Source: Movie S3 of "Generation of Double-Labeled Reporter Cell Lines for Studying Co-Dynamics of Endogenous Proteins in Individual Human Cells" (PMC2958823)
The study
The authors tag proteins at their own gene loci in H1299 human lung carcinoma cells and follow them in single living cells. The line filmed carries thioredoxin 1 tagged with CFP, thioredoxin reductase 1 tagged with YFP, and a red tag, mCherry, on two other proteins: XRCC5 (located in the nucleus) and DAP1 (mainly in the cytoplasm).

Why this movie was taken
It shows only the red (mCherry) channel; cyan, yellow and transmitted-light images are separate movies. The red pattern, brighter in the nucleus and dimmer in the cytosol, is used by software to find cell and nuclear outlines, and is a comparison for the two thioredoxin-system proteins. The drug is camptothecin (CPT, 10 µM), which evokes oxidative stress, added by replacing the medium under the microscope. Single panel, 20× objective, one frame per 20 min, from 2 h before to 36 h after drug addition. The printed clock (hours:minutes) reads zero at drug addition. No scale bar.

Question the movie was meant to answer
Does the level or distribution of the red-tagged proteins change in the cells after the drug, and if so, how?

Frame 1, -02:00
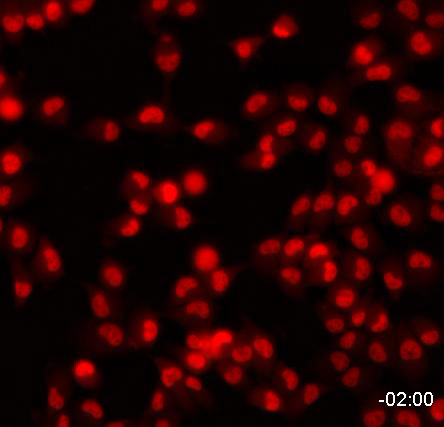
These H1299 lung carcinoma cells carry two mCherry-tagged proteins made from their own genes, so the signal is the sum of both. XRCC5 (Ku80) pairs with Ku70 in the nucleus and, as known from other work, clamps onto broken DNA ends to start end-joining repair; DAP1, mainly cytoplasmic, has been linked to restraint of autophagy. Camptothecin will trap topoisomerase I on DNA, and replication forks that run into the trapped complexes become double-strand breaks, with oxidative stress accompanying the damage. The test is whether this red pool changes in amount or place, as a comparison for the thioredoxin proteins.

Two hours before the drug, the population looks healthy and attached: most cells are spread, some with tapering extensions, and keep a bright nucleus within a dim cytosol, as expected for abundant Ku80 with weaker DAP1. Darker patches inside many nuclei are probably nucleoli, where the tagged protein is less concentrated. Brightness varies moderately between cells, so any drug effect must be judged against that spread. A few round, bright cells show no nuclear boundary; they are probably in mitosis, when envelope breakdown mixes the two pools and rounding thickens the cell, although a loosely attached or dying cell could look similar.

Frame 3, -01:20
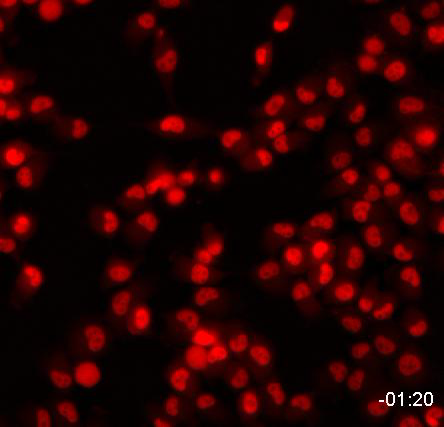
The untreated population is dividing actively, and the guess that the round, bright cells were in mitosis now has direct support. By -01:40 at least three of them had each been replaced by a close pair of small nuclei, with dim cytosol around them. The tagged nuclear protein, mostly Ku80, therefore seems to re-enter re-forming daughter nuclei within about 20 min of division, probably by import once the envelope closes.

One cell near the dense group shows the whole sequence: it has a distinct nucleus at -02:00, is round with evenly mixed signal at -01:40, and has become two daughters by -01:20. Other cells have newly rounded and lost their nuclear boundary, so entry into mitosis continues. Interphase cells crawl modestly and keep the same nuclear-to-cytosolic pattern.

This baseline matters: cycling cells must replicate DNA, which is when camptothecin is known to do most damage, and mitosis alone redistributes this signal briefly without any drug.

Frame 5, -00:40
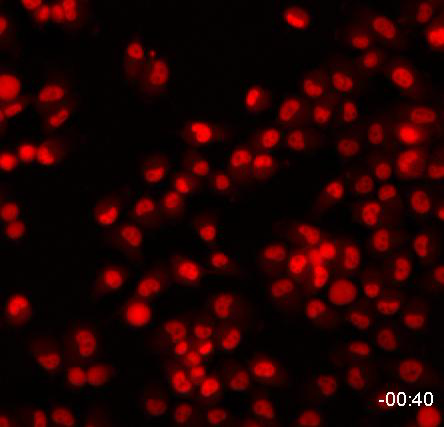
The untreated population keeps cycling, and the reporter's mixing and re-sorting repeats in cell after cell. Two cells at the sparse edge, and one in the dense cluster, had distinct nuclei at -01:20, were swollen or rounded with evenly mixed signal at -01:00, and are paired daughters by -00:40. A cell beside the lower group also rounded by -01:00 but has not yet divided, so time spent rounded varies. Other cells have just rounded, including one below the dense cluster.

Daughters then re-enter interphase. One pair in the lower left is compact and bright at -01:00, but broader and dimmer 20 min later, probably because the cells flatten rather than lose protein. An older pair in the centre has moved apart, and darker patches, probably rebuilt nucleoli, are visible in the upper nucleus; slight defocus at -01:00 prevents timing their return.

Interphase cells show no shared shift in amount or place, so the pre-drug baseline holds apart from these mitotic swings.

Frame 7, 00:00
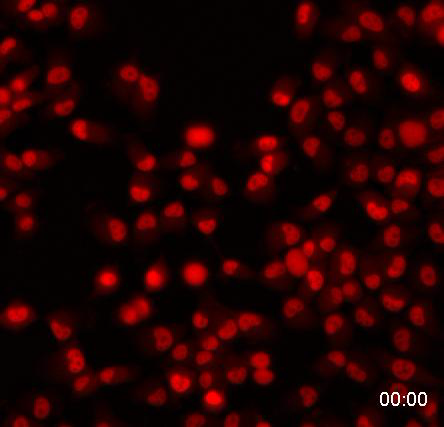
The untreated cycle runs right up to drug addition, so the drug meets cells at every stage, including several in mitosis. The rounded cell below the dense cluster has divided by -00:20, and its daughters already show separate nuclei in dim cytosol. The slower cell beside the lower group has also divided, after at least 20 min rounded, and its daughters still abut. A cell at the lower group's edge goes from interphase nucleus to round and mixed to two daughters within 40 min.

Upper right, one cell's nucleus brightens and becomes more compact at -00:20, then its signal spreads evenly through a large round cell by 00:00, as expected when the envelope breaks down and frees Ku80. Two central cells, round since -00:20, have not divided.

Interphase cells keep their nuclear-to-cytosolic pattern. This completes the baseline: at time zero, camptothecin has had no time to act, so none of these changes should be credited to it.

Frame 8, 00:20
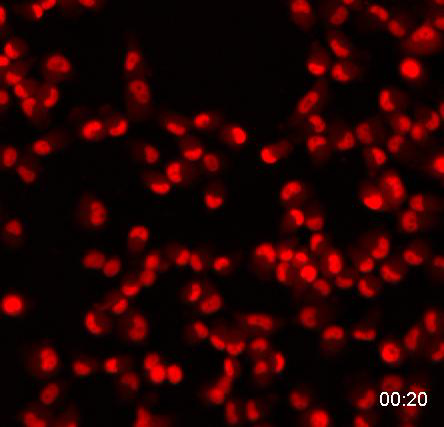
At the first frame after the medium change, the cells have drawn in. Across the field the cytosol has shrunk to small rounded bodies, and many nuclei, oval before, are now crescent- or kidney-shaped and pushed to one side of the cell. Probably actomyosin contraction and partial loss of spreading force the nucleus against a compact cytoplasm that indents it. Because this is shared by the whole field at once, it may be a response to the fluid exchange, with its shear or cooling, rather than to DNA damage; without a drug-free control the movie cannot separate these.

The cells have also rearranged as much as they normally do over about three frame intervals. Either the exchange took longer than the 20 min on the clock, or flow and contraction displaced them, so rates should not be read across this step.

Median nuclear signal rises by about a quarter while nuclear area falls by about an eighth, leaving the total per nucleus nearly unchanged; compaction explains this better than new protein. The signal remains mainly nuclear.

Mitosis still finishes: the large round cells upper right, in the centre and in the dense cluster seem to have become close pairs. Two cells, upper right and far left, are newly rounded, so division has not stopped at once.

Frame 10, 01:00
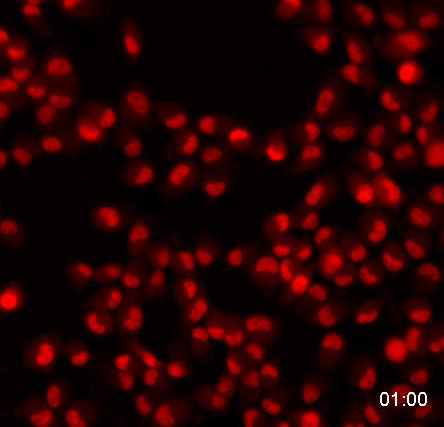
The cells are partly recovering from the contraction that followed the medium change. By 01:00 their dim cytosol spreads wider again, and many nuclei are dimmer, with dark, probably nucleolar, patches visible once more. This reversal supports compaction or focus, rather than new protein, as the cause of the brightening at 00:20, and fits a handling response better than progressive drug damage. Blur at 00:40 prevents timing the recovery, and many nuclei remain kidney-shaped, so it is incomplete.

Cells still enter mitosis: one in the lower right has rounded and lost its nuclear boundary by 00:40 and stays round at 01:00. It was probably already past the G2 checkpoint that DNA damage can activate. A large cell in the dense cluster looks broad and even in the blurred frame, but at 01:00 it keeps a brighter nucleus inside dimmer cytosol, so it is still in interphase, perhaps late G2; the companion transmitted-light movie shows it spread, with nucleoli. The far-left and upper-right cells, round at 00:20, remain undivided 40 min later; mitosis may be slowing, but rounded time varied before the drug.

Interphase signal stays mainly nuclear. Ku80 binding to broken DNA could occur without changing this pattern.

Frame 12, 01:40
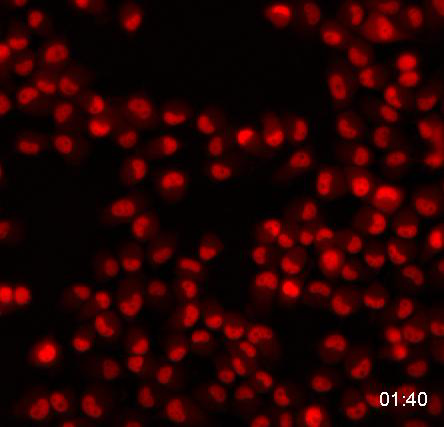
The cells already committed to mitosis are completing it in camptothecin. The lower-right round cell has split into two by 01:20, and the far-left and upper-right cells follow by 01:40. This weakens my suggestion that mitosis was slowing: at 01:00 those last two still had a brighter core inside a dimmer rim, so they had probably rounded before envelope breakdown. Their signal is evenly mixed only at 01:20, and they divide within the next 20 min, much as untreated cells did.

The lower-left cell's nucleus becomes compact and brighter, perhaps late G2 or prophase, although contraction could look alike. The large cell in the dense cluster keeps a bright nucleus and dimmer surround, so it too waits in interphase or late G2.

Interphase cells keep mainly nuclear signal, with no shared change in amount. Many nuclei remain kidney-shaped, so they have not regained their pre-change form. Damage in S-phase cells may be accumulating, but this reporter does not show it.

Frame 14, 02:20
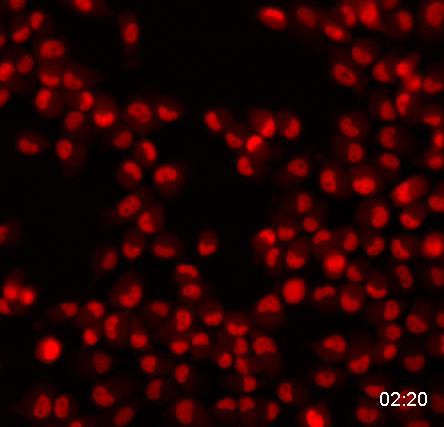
Cells are still entering mitosis more than two hours into camptothecin, so any DNA-damage checkpoint has not yet closed the G2-to-M gate for every cell. The lower-left cell, whose compact, bright nucleus I read as possible prophase, is now round with evenly mixed signal, which supports that reading: its envelope has probably broken down and released Ku80. The cell at the lower edge of the dense cluster does the same, keeping a compact bright nucleus through 02:00 and becoming large, round and mixed by 02:20. A third, at the right margin, probably follows. These cells were probably already in G2, beyond the replication that makes camptothecin most damaging, though this reporter cannot show cell-cycle phase.

The far-left and upper-right daughters are losing their compact outlines as they begin to spread. The large cell in the dense cluster still keeps a bright centre and dimmer surround, so it has not progressed through mitosis. Interphase nuclei remain often kidney-shaped, with no shared change in red level or nuclear location.

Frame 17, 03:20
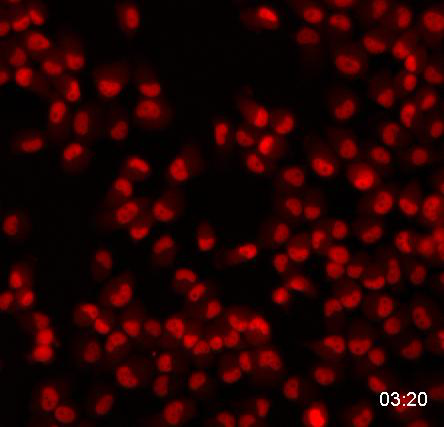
Cells that had entered mitosis in camptothecin are finishing it, and for now few seem to be replacing them. The round, evenly mixed cells at lower left, at the dense cluster's lower edge and at the right margin have split or are splitting by 03:00, and their daughters hold concentrated nuclear signal by 03:20, so nuclear import of Ku80 still works.

The large cell in the dense cluster now goes through mitosis too: its bright core gives way to an even mix at 03:00, and it is two daughters by 03:20. The companion transmitted-light movie shows it spread until 02:20 and rounding only at 02:40, so once it committed it divided at normal speed. Its large, bright nucleus had been present since about 01:00, which fits late G2 without proving a delay.

By 03:20 no clearly mixed round cell remains, although one in the dense cluster has a compacting, brighter nucleus and may be next. A G2 checkpoint may be starting to hold cells back, but a single such frame could be chance. Interphase nuclei, many still kidney-shaped, show no shared change in red level or location.

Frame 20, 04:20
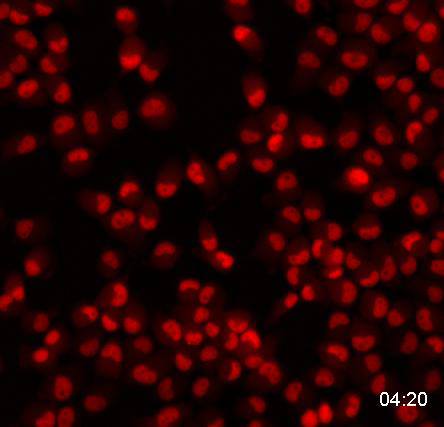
Cells now enter mitosis only rarely, strengthening the case that camptothecin damage is closing the G2-to-M gate. The only clear division in this hour is at the lower edge of the field: a compact cell with a bright core becomes round and evenly mixed by 03:40, stays so at 04:00, and is two daughters by 04:20. The dense-cluster cell I expected next still has a bright core inside dimmer cytosol, so its envelope has probably not broken down. A late-G2 or prophase delay would fit, but this reporter does not show checkpoint signalling. The lower-left daughters separate and spread, so interphase re-entry continues.

Interphase cells remain motile but have slowed: a typical nucleus now shifts by under a fifth of its diameter in 20 min, against about a third before the drug. Several in the centre and upper left move toward their broader cytosol, with the nucleus trailing. Off-centre, kidney-shaped nuclei may therefore partly reflect migratory polarity, rather than only the lasting contraction I proposed. Crowding, drug or handling could each slow them. The tagged proteins show no shared change in level or nuclear location.

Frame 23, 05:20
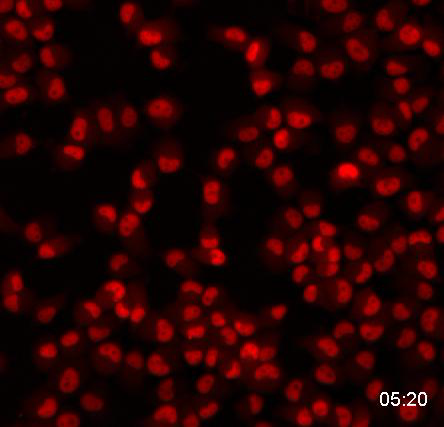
The cells have now all but stopped entering mitosis. Through this hour no interphase cell clearly rounds and mixes its nuclear and cytosolic signal, whereas before the drug several did so every 20 to 40 min. This strengthens the case for a G2 block, probably through checkpoint kinases responding to camptothecin breaks, although a stall in S phase would also starve mitosis of new cells. The dense-cluster cell I expected to divide keeps its bright nucleus, now indented beside spread cytosol, so it looks more like a held interphase cell than one in prophase. The last daughters, at the lower edge, spread and dim as earlier pairs did.

The cells stay motile, if slower than before the drug: the central one travels along its long cytosolic extension, nucleus behind, which supports polarity as one cause of off-centre nuclei.

Some nuclei show small, round dark spots, probably nucleoli, but these are so far no deeper than the patches seen before the drug. Camptothecin is known to inhibit rRNA synthesis and compact nucleoli, but sharper focus could equally explain this. Overall red level and nuclear location hold steady.

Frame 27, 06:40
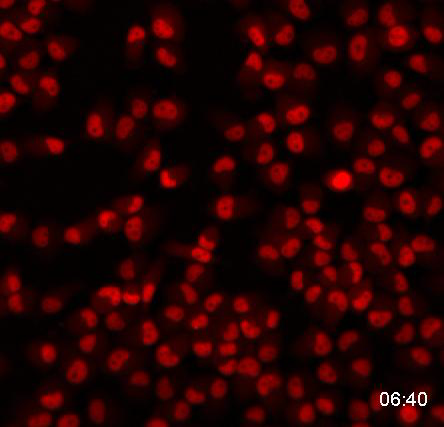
The G2-to-M gate now looks shut: for a further 80 min no cell clearly rounds up and mixes its nuclear and cytosolic signal, and no new daughter pair appears. Several cells per hour divided before the drug, so chance is now a poor explanation. A G2 checkpoint arrest or an S-phase stall would both fit.

The bright cell in the right-hand population has rounded its indented nucleus into a more intense, featureless core, still inside dim cytosol. It may be retrying prophase or beginning to condense before death; its envelope seems intact.

Arrested cells still crawl. The left-hand cell moves toward its leading cytosol, nucleus behind, while the central one swings its broad cytosol from its lower side to one flank, so polarity is being reset and the cytoskeleton works.

Small, round dark nucleolar spots persist over several frames, making focus alone less likely and fitting nucleolar compaction. Red level and nuclear location remain broadly unchanged.

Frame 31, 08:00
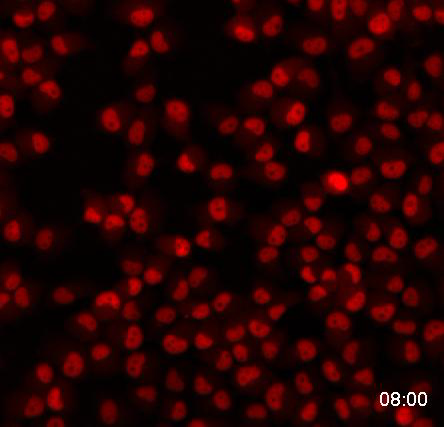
The cells remain held in interphase: another 80 min passes with no clear signal mixing or new daughter pair. One cell at the lower right corner, partly hidden by the clock, is bright and rounded around 07:00 to 07:20 but is not replaced by two. This extends the division block to well over two hours, though the marker still cannot separate G2 arrest from an S-phase stall.

The intensely bright cell in the right-hand population keeps a compact core beside dim cytosol throughout. So long a wait without mixing makes an ordinary prophase unlikely; a prolonged prophase-like hold or early nuclear condensation remains possible, but it has not fragmented.

Motility continues without division, at less than half its pre-drug pace. In the left-hand chain, the trailing cell advances toward its cytosol and closes on its neighbours. Nearer the centre, a narrow, stretched nucleus moves along its cell's extension and becomes rounder, suggesting that mechanical strain on it eases.

Dark nucleolar spots persist in many nuclei, still consistent with nucleolar compaction. The tagged pool stays mainly nuclear, but its brightness starts to slip, by roughly a tenth in both nucleus and surrounding cytosol since 06:00; flattening, bleaching or protein loss could each do this.

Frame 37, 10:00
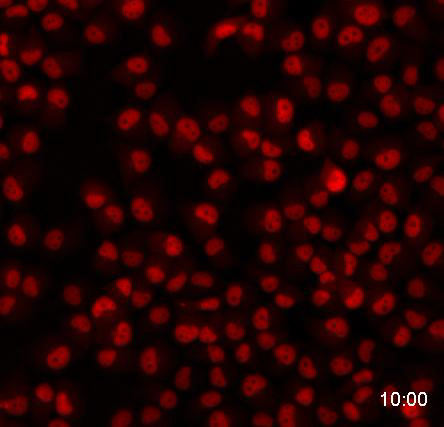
The cells remain held in interphase but alive and motile: over two more hours none clearly rounds up, mixes its nuclear and cytosolic signal or leaves a new daughter pair. Camptothecin has therefore probably blocked division without yet causing visible death in this field.

Migration is fading, with a typical nucleus moving only about a tenth of its diameter in 20 min, a third of the pre-drug pace. Some cells still travel: in the left-centre group, one cell pushes its cytosol downward by 08:40 and its nucleus follows, so it separates from its neighbours. At the upper edge another stretches into an arc with a trailing tail, probably from traction as it migrates, although shrinkage before detachment could look similar.

The intensely bright cell keeps its compact core but shifts its cytosol from one side to a pointed upper extension. That renewed polarity weakens my suggestion of early death and makes an ordinary prophase still less likely.

Small, round dark spots, often one or two per nucleus, are now deeper than before the drug, fitting nucleolar compaction. Tagged protein stays mainly nuclear but is dimmer across the field: tracked nuclei have lost about a sixth, and their surrounding cytosol about a fifth, of their 06:00 signal. Flattening explains part of this, since nuclei also grow broader; bleaching or protein loss could explain the rest.

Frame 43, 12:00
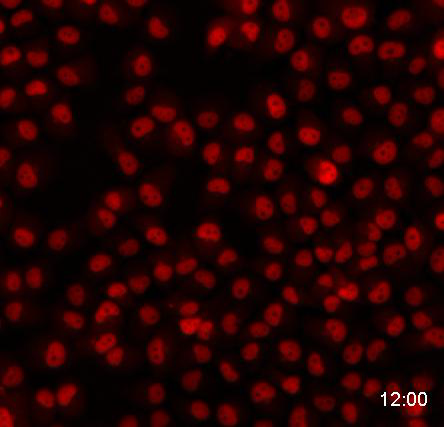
The cells stay blocked from division, now 12 h into camptothecin, and move slowly: none clearly rounds up and mixes its signal, and no new daughter pair appears.

The intensely bright cell in the right-hand population loses its smooth, featureless core. From about 11:00 its nucleus shows internal texture, and by 12:00 it has darker patches beside broader cytosol. It has probably flattened again with its nucleoli intact, which argues against the early nuclear condensation I suggested. The upper-edge cell relaxes from an arc to an oval nucleus and remains attached, favouring migratory traction over shrinkage before detachment. The narrow nucleus left of centre shortens as well.

Below it, one nucleus becomes brighter and more compact while pressing against its neighbour, its spots becoming harder to see. Crowding and thickening could explain this, as could early condensation, since its signal stays nuclear.

Elsewhere, small nucleolar spots persist. Nuclei hold nearly steady in brightness over these two hours, while the cytosol around them fades by about another tenth, so the nuclear-to-cytosolic contrast rises. Cell spreading would thin the cytosol in this way, though loss of DAP1 is possible.

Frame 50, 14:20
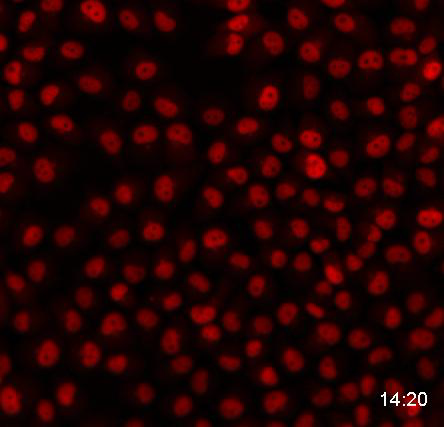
The division block holds while the arrested cells spread into open space. Through 14:20 none rounds up with mixed signal or leaves new daughters, and none visibly fragments or is lost from the interior of the field. Cells around the central gap shift into it, so nuclei become more evenly spaced, although the average nucleus now moves less than a tenth of its diameter in 20 min. Loss of free space could slow the cells, as could the drug.

The compact nucleus I flagged below centre-left broadens, and its dark spots are visible again by 12:40; this favours crowding or thickness over early condensation. The brightest cell on the right likewise keeps clear, round spots.

Crowding and migration still deform nuclei. One right of centre narrows to a rod by about 13:40 as its cell passes between neighbours, then partly widens. Just above it, a bright nucleus slides away from a crowded cluster and ends elongated and smoother, perhaps squeezed too, though condensation remains possible.

Dark, probably nucleolar spots persist in many nuclei. Ku80-dominated signal stays nuclear but has dimmed: tracked nuclei are about a fifth below, and the surrounding cytosol about a third below, their 06:00 brightness. Broader nuclei and thinner, spreading cytosol account for part of this; bleaching or protein loss may add to it.

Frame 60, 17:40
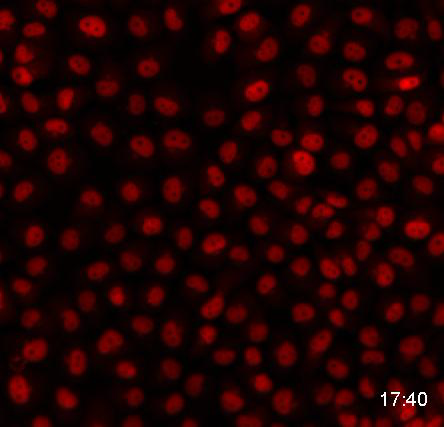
The division block persists: more than 12 h after the last clear mitosis, no cell rounds up with mixed signal. Closely set nuclei right of centre could pass for new daughters, but they were already separate and one migrates up to join the others, so this is crowding.

Most cells have nearly settled, shifting only about a sixteenth of a nuclear diameter in 20 min, a fifth of their pre-drug pace. Single cells still change shape. By 17:40 the bright upper-right cell has a rod-like, more intense nucleus with its cytosol drawn out to one side; below it, a neighbour holds a long one-sided extension from about 16:40. Traction and squeezing are likely, though early condensation remains possible for the rod. The smooth, elongated nucleus I flagged last time regains dark spots by 15:00 and broadens, which favours squeezing over condensation.

At the lower left margin, dim rings beside a nucleus persist from about 15:20. They may be blebs or remnants of a dying cell, a first hint of death, but vacuoles are possible. Elsewhere the Ku80-dominated signal stays nuclear and continues to dim slowly, by now about a quarter below its 06:00 level in tracked nuclei.

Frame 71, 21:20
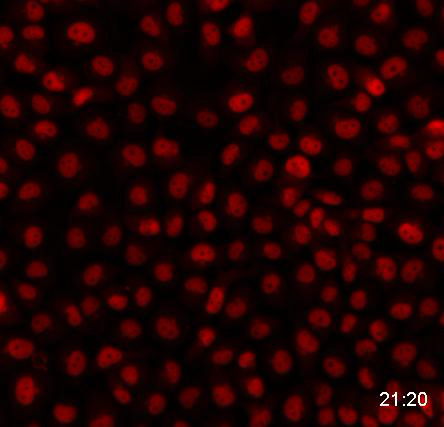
The division block holds past 21 h of camptothecin, and the surviving cells have become almost stationary: none clearly rounds up with mixed signal or leaves new daughters, and a typical nucleus drifts by about a twentieth of its diameter in 20 min. Loss of motility is therefore as general a response here as loss of mitosis, though the packed layer must contribute.

A few cells still travel. The upper-right cell with the bright, rod-like nucleus moves toward its drawn-out cytosol, quickly until about 19:00 and then slowly. Its nucleus widens and shows a dark spot by 19:20, which favours squeezing over condensation. At upper left, two cells also advance into more open space, one with its nucleus narrowing behind leading cytosol.

The dim rings at lower left now lie on the opposite side of the neighbouring nucleus, having shifted apart from it. That makes blebs or remnants of a dead cell more likely than that cell's vacuoles, and the companion transmitted-light movie shows a small granular body at this place, but no death was seen.

Nucleolar spots persist in many nuclei. Ku80-dominated signal stays nuclear, so prolonged arrest has not visibly relocated this pool. Its brightness changes little in this interval.

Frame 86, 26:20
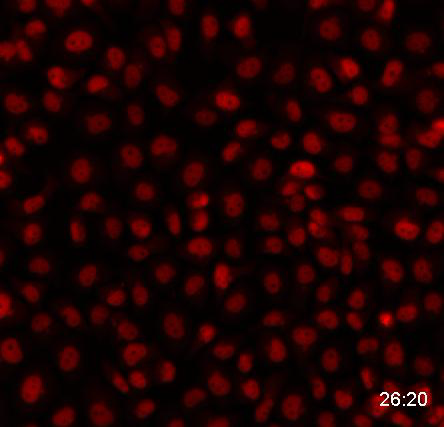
The division block holds past 26 h, but arrested cells now start to die inside the field. In the lower right, a nucleus of ordinary size until 25:00 shrinks to about half its area by 25:40 and becomes a compact, intense, nearly featureless body. Chromatin condensation with cell shrinkage, probably apoptosis after unrepaired breaks, would concentrate the Ku80-dominated signal this way; the companion transmitted-light movie shows that the cell rounds at 25:20 and then blebs, so it is not a late mitosis. Left of centre, a nucleus pressed against its neighbour becomes brighter and patchy by 26:20; the same companion shows both cells rounded, with the nucleus still whole in the red channel, so they may be detaching or beginning to die.

This rounding is part of a wider change: by 26:20 roughly one nucleus in ten sits in a rounded, refractile cell, against very few at 14:20. Other compact shapes look mechanical. The bright cell right of centre flattens its nucleus against one side between 23:00 and 24:00, keeping a dark spot, with cytosol extending from the other. Two nuclei below it converge and overlap in the crowded layer.

The dim rings have left their place at lower left, further favouring loose remnants over vacuoles. Other cells barely move and keep nuclear signal, still dimming slowly.

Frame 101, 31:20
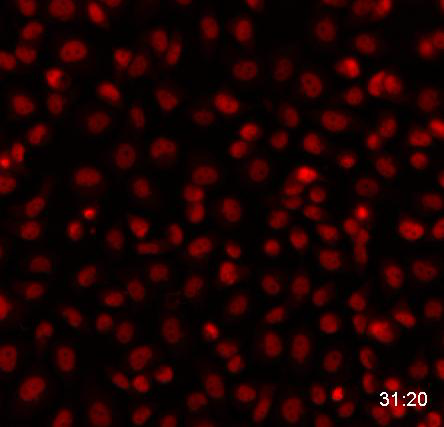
Death is now spreading to scattered single cells, while most of the arrested population survives. At left, a nucleus still broad at 28:40 is a small, intense body by 29:00, with a tiny separate piece beside it from about 30:00, which fits nuclear condensation and fragmentation in apoptosis. Right of centre, a nucleus rounds and condenses between 28:20 and 29:00 and stays compact. Another near the upper right corner and one at the bottom right follow by 30:20 to 30:40, and a further one right of centre by 31:20. Camptothecin breaks left unrepaired, or collapsed forks, are the probable trigger, with brightening from packing rather than new protein. The companion transmitted-light movie shows blebbing around several of these bodies, and about three in ten nuclei lie in rounded or blebbing cells by 31:20, so cell rounding runs ahead of visible condensation.

The lower-right compact body stays condensed for hours without dividing and ends against a neighbour's nucleus, favouring death over mitosis. The patchy nucleus left of centre stays whole beside its neighbour, so I drop early fragmentation.

At the upper right, two nuclei come to adjoin by 30:20. They were separate at 29:00 and one moves across to the other, so this is a neighbour's arrival rather than a division. Surviving cells keep the tagged pool nuclear.

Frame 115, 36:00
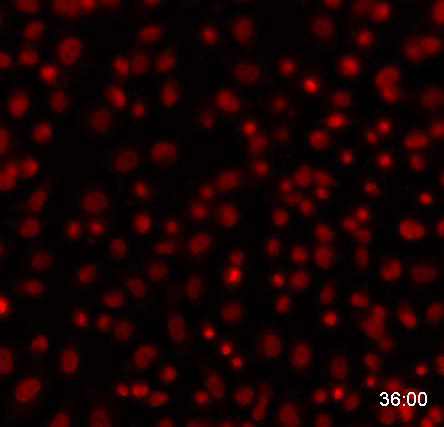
Death now spreads through the arrested population, while one cell appears to escape the division block. Chiefly on the right and along a lower-central chain, many nuclei become small, intense and featureless, usually staying so for hours. By 36:00 about half of the nuclei lie in cells that have rounded or are blebbing in the companion transmitted-light movie, up from about three in ten at 31:20. Apoptosis is likely, though caspases are not shown.

In the dense cluster, the long-bright nucleus gives way by 33:00 to a large, round, evenly mixed cell, as after envelope breakdown. It stays so through 34:40, longer than untreated mitoses, and at 35:00 is replaced by several irregular, adjoining nuclei. This fits checkpoint escape with damaged chromosomes missegregating, or mitotic slippage, so the block was leaky for at least one cell. At lower right, signal also spreads and then looks lobed, but a condensed body lies on that cell and the companion shows it flat, never rounded; overlap or a broken nuclear envelope explains it better than mitosis.

Many broad nuclei survive, dimmer than earlier. The Ku80-dominated pool shows no clear relocation except in the mitotic cell; it brightens where nuclei compact, probably by concentration rather than new synthesis.

